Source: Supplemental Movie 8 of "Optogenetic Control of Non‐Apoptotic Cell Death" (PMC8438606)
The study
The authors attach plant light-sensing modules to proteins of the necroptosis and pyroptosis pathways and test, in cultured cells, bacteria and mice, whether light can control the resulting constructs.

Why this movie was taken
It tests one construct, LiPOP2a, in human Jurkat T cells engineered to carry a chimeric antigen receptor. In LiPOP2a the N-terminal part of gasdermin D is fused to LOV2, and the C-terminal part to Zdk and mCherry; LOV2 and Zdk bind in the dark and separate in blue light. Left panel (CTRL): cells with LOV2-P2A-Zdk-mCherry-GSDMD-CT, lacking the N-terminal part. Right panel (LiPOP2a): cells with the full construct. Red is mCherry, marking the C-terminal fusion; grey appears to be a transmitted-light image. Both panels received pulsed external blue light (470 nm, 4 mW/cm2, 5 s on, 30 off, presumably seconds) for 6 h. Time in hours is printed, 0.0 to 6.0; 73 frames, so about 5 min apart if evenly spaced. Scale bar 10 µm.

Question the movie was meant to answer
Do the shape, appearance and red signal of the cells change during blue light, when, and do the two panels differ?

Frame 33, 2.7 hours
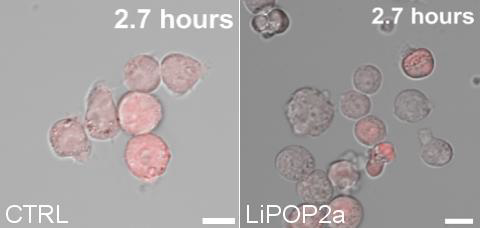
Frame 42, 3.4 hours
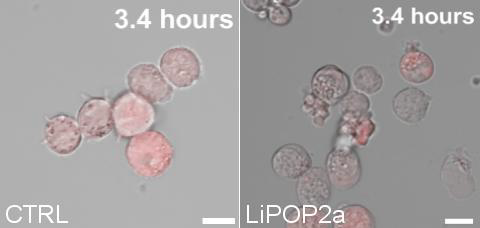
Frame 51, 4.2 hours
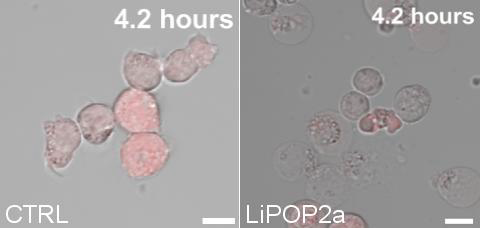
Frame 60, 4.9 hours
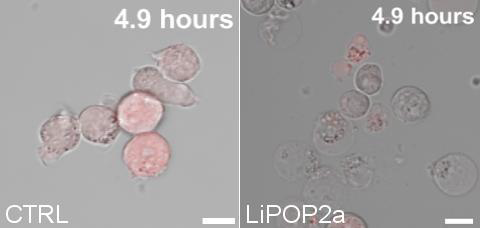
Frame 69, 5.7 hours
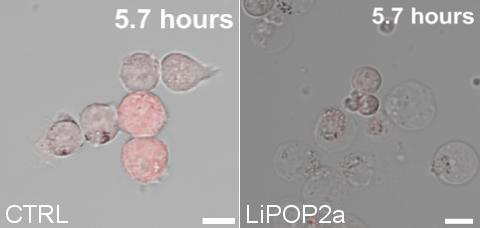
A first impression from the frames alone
Cells contract and bleb well before they swell and lyse. Seen: most dying cells first shrink, bleb or fragment within about one frame interval, stay compact for tens of minutes to more than an hour, then round up, balloon and go pale. The lower cell of the touching pair repeats the sequence late: it collapses at 5.3 h and is a ghost by 6.0 h. Known: gasdermin D pores are normally linked to swelling and rupture, with blebs near rupture. Inference: a reduced pore dose may first lose potassium and admit calcium, or damage mitochondria, giving an apoptosis-like phase, with lysis once pumping fails. Apoptosis followed by secondary necrosis would look the same.

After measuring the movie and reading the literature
Light-killed T cells shrink before they burst
In one movie of T cells killed by a light-switched pore protein, 8 of about 11 dying cells first shrank or bubbled and 7 of those 8 were followed until they swelled and went pale, while 3 swelled directly; the cause was not tested.

Cells killed by gasdermin D are expected to swell and burst. In this field 8 of about 11 dying LiPOP2a T cells contract, bleb or break into lobes first. Seven are followed to a pale ghost; the large granular cell leaves the view. Three cells swell directly: the lower-left touching pair and the pale right-hand cell. The compact stage lasts from about 20 min (isolated cell) to over an hour (upper-right cell). The first reader's observation holds, with those exceptions.

What causes it was not tested. There is no caspase, mitochondrial, calcium or dye readout, no pore-dead mutant and no dark movie, so the reader's mechanism can be neither confirmed nor refuted.

One cell could be measured cleanly. The upper-right cell loses 16% of its area at frame 30, an underestimate, and its texture doubles. Its summed red is not reduced for about an hour, then drops as it balloons. Three cautions apply. A crawling control cell varies as much in area between frames, so the persistence and the sharp outline, not area alone, carry the claim. Summed red rises 20% on contraction, so it is only a rough measure. And in S9 one contracted cell starts to lose red before ballooning and holds much of the rest in the balloon until a final sudden loss.

The order repeats in the LiPOP2b T-cell movie, in about 7 of 10 cells, with a shorter compact stage. HeLa cells mostly round up and balloon without fragmenting. No control panel shows it by eye, which argues against plain phototoxicity.

The best reading is an apoptosis-like phase followed by lysis, about even odds. Gasdermin D's N-fragment alone triggers cytochrome c release and caspase-3 in 293T cells, and apoptotic Jurkat cells look like this. The paper's plots show annexin-only cells at 7.76% with LiPOP2a and light, against 1.28% in the lit control. Against it, LDH is already released at 2 h, before this field's first contraction, and some cells skip the phase. Sublytic, flickering pores are the main rival. Macrophage pyroptosis differs from both fields, swelling minutes before rupture.

The paper shows this movie in Fig. 5e, arrows only the bubbles and calls the death 'pyroptotic morphology'; lobed cells stand unmarked at 4 h. No supplementary figure of the T cells was found by term search. The nearest opened paper, PMC6459836, already links gasdermin N-fragments to mitochondria and caspase-3. What is left is the order and timing in light-activated T cells: a new case of a known kind.

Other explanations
1. Sublytic or flickering plasma-membrane pores (potassium loss, calcium entry, repair, then lysis): about 30%. For: light-activated gasdermin D pores open and close with calcium flares (PMC8748731); 2 h LDH release; red loss during contraction in the S9 cell. Against: lobed fragmentation is apoptotic in look; macrophage pyroptosis shows swelling about 13 min before lysis and blebs at rupture (PMC6294780).
2. Ordinary apoptosis from expression or light stress independent of pore activity: about 15%. For: control lacks the whole N-terminal part; no pore-dead mutant; 10-15% double positives in dark and control samples (Fig. 5i). Against: lit control panels do not contract by eye in 6 h.
3. Focus, detachment or drift artefact: under 5%. Against: neighbours stay sharp and unchanged while single cells contract; repeats in S9.
4. Two separate populations. Compatible with any of the above; a dose rule was not shown, since the direct swellers are dim but some contracting cells are dim too.

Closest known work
Nearest: PMC6459836 (opened in part). Gasdermin E-N and D-N permeabilise mitochondria and activate caspase-3; for gasdermin E-N, mitochondrial protein release is seen before ballooning. Same: N-fragment first starts an apoptotic route, lysis later. Different: transfection or inflammasome, not light, and no shrink-then-swell timing in the passages read. Left as new: only the order and timing in light-activated gasdermin D T cells (8 of about 11, and about 7 of 10 with LiPOP2b), without mechanism.
PMC6288192 (opened in part): Jurkat apoptosis blebbing and disassembly, then secondary necrosis; same cell and look, different trigger.
PMC6294780 (opened in part): macrophage pyroptosis, mitochondrial depolarisation 18-21 min and swelling about 13 min before rupture; no contraction stage in passages read.
PMC8748731 (opened in part): light-activated gasdermin D, dynamic pores, calcium flares, bubbling; no compact phase in passages read.
PMC10611922 (opened in part): protein release in pyroptosis not size-limited.
Abstract only: PMC5682879 (permeability coincides with swelling; death separable from lysis), PMC9943860.

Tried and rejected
Global-threshold segmentation failed on printed text and touching cells; redone with text masking and a local window, still including halo and, in S9, neighbour debris. Balloon-stage areas are not used. Red in a fixed box over the chain was not used because fragments drift out. Area change alone rejected as proof because a control cell fluctuates as much from frame to frame. A dose rule (bright contracts, dim swells) was not supported. A claim that red leaves exactly on swelling was dropped after the S9 cell.

